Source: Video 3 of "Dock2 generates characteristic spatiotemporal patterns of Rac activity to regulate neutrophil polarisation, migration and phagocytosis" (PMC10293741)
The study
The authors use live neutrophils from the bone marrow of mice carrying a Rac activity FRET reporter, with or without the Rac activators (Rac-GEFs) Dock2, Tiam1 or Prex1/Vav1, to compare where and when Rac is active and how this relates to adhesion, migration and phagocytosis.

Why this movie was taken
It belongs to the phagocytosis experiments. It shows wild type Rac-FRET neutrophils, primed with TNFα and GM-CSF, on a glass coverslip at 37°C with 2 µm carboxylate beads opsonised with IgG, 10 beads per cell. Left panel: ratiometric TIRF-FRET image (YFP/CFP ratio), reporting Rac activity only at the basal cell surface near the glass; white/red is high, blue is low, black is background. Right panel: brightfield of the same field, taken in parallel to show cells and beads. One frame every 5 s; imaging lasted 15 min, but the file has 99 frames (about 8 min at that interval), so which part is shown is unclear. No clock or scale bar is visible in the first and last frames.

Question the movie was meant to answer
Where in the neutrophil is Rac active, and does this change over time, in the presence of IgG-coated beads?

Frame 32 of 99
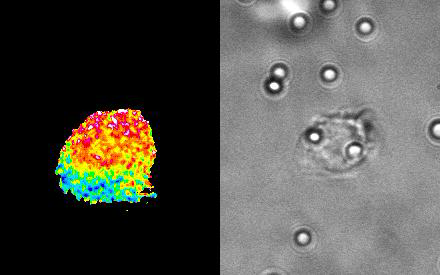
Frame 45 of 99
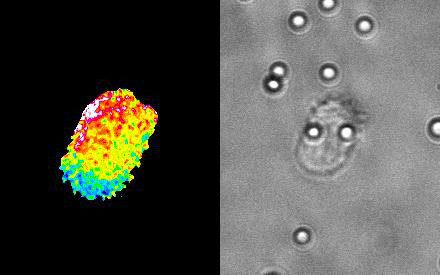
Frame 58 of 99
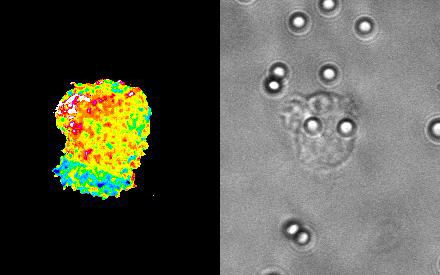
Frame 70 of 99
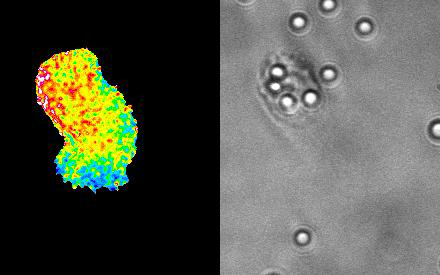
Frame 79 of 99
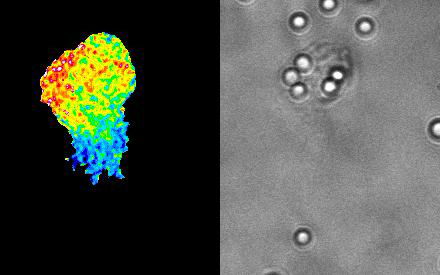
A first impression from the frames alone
Front Rac activity rises and falls in repeated pulses about 75-110 s apart. Seen: strong basal Rac patches peak near frames 40-45, 57-59, 73-76 and 96-99, with a weaker peak near 26. Dips fall near 31-32, 51-54, 65-68 and 82-87. Spacing is roughly 14-22 frames. Each revival accompanies a new edge deformation or change of direction. The notes treat each dip separately, not as a series. Established: Rac and actin can behave as an excitable system. Inference: an intrinsic pulse generator may offer the cell a new front every one to two minutes, with beads only biasing its position. A few irregular cycles in one cell may be chance.

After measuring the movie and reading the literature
Neutrophil front Rac fluctuates, without proven rhythm
In the one bead-hunting neutrophil filmed, the Rac signal at the front does brighten and fade, but only about three of five listed peaks and three of four listed dips hold up, no regular rhythm can be shown, and the proposed time scale is probably too fast.

A neutrophil hunting beads must keep choosing its front, and Rac activity marks it. The first reader saw the Rac-hot zone flare and fade and proposed an internal pulse maker with a beat of 75-110 s. The tests that claim needs most, bead-free cells and Rac-GEF-deficient cells with beads, cannot be run here; those that can be run do not support it.

The flaring is partly real, in one cell. Measured in every frame, 3 of 5 listed peaks and 3 of 4 listed dips hold in the pooled front. The front dims at frames 30-31, brightens strongly by 37-38, falls by 54, rises modestly at 73-76, is very low at 82-87 and recovers weakly at the end. It does not follow the cell core and runs against the rear (r=-0.41), so a common focus change alone is not enough. Frame 26 depends on detrending, the 57-59 window is at or below trend apart from a narrow peak at 59, and 65-68 is a high, not a dip.

There is no evidence of a beat. Front-band gaps are about 22, 8, 8 and 14 frames and change with band width. None of twelve measures passes a red-noise test, and 0 of 4 cells in two other movies does, though in other assays. The test is weak: it finds a 2 SD rhythm nine times in ten but a 1 SD rhythm only one time in five. Rhythm is unproven, not disproved.

Two features of the file affect timing. The ratio panel behaves as a five-frame running average, and stills in Figure 8B imply about 8.5 s per frame, which would make the claimed spacing 120-190 s.

The link to movement went against a simple reading, including mine. The hot zone points roughly where the edge grows, but Rac in a given sector does not rise when that sector advances (r=-0.11), and protrusion six frames after front Rac is negatively related (r=-0.54). The hot zone drifts steadily to the left, rather than resetting with every revival. Three bead losses (66, 74, 76) fall close to front peaks at 67 and 75, which favours a bead effect for those two, but the largest rise has no new bead.

The paper reports Rac high at the leading edge and bead contact, higher in moving cells, and 6.5 s front-rear waves. Slow recovery after local Rac inhibition is known in HL-60 cells. What is seen is uneven front Rac over minutes in one neutrophil; its cause is untested.

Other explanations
1. Bead contact or uptake raises front Rac (about 20% as main cause, raised). For: three bead losses from their resting places, f66, f74 and f76, lie within about two frames of band15 peaks at f67 and f75; the paper reports Rac high at bead contact. Against: the largest rise, f31-37, has no new bead in the frames seen; only three events; local Rac at each bead was not measured because panel registration is unknown.
2. Intrinsic slow pulse generator (about 8%). For: the f31-37 rise is strong and front-specific. Against: 2 of 5 peaks and 1 of 4 dips fail; no repeat in this cell or four others. The test is weak for three to four cycles. The needed tests, bead-free primed cells and Rac-GEF-deficient cells with beads, cannot be run.
3. Focus, illumination or display (about 10% as main cause). For: drops at f41 and f60 are shared by front, core, rear and whole cell; f67-68 is a shared high; running average and clipped white. Against: f31-37 and f82-87 are front-weighted.
About 7% is left for other causes.

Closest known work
Nearest: PMC10553818 (opened, passages): local Rac negative feedback at the front of HL-60 neutrophil-like cells, 90 s recovery half-time of the Rac response in latrunculin-treated cells, and mention of earlier Rac oscillations. Differs: optogenetic, cell line, no beads.
PMC10293741 (source, opened): same cell and probe; 6.5 s waves and migrating-versus-stalling differences.
PMC6705860 (opened, passages): microglia, ruffles of about 6 s and dorsal actin waves of about 2 min; actin/height, not Rac.
PMC7380942 (opened, passages): Rac1/RhoA oscillations at the front of migrating cells.
PMC10724141, PMC4766498: search listing only.
Left as new: only that front Rac in one primary neutrophil among IgG beads varies unevenly over minutes.

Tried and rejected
Twelve front, core, rear and whole-cell measures with two detrends and matched red noise (16); circular shift of the reader's windows and injected rhythms (23); matched nulls for four other cells (30); lagged and sector-wise Rac against edge movement, which went against my own turning explanation (30); bead-loss times, which partly favour the bead rival (30). Corrected from my first version: the last gap is 14 frames, not 22, because the peak finder gives f89 and the f97 rise is too near the end. Bead at (97,134) in a check is inside the cell and was ignored. Not possible: bead-free or GEF-deficient phagocytosis movies, raw channels, local Rac per bead.

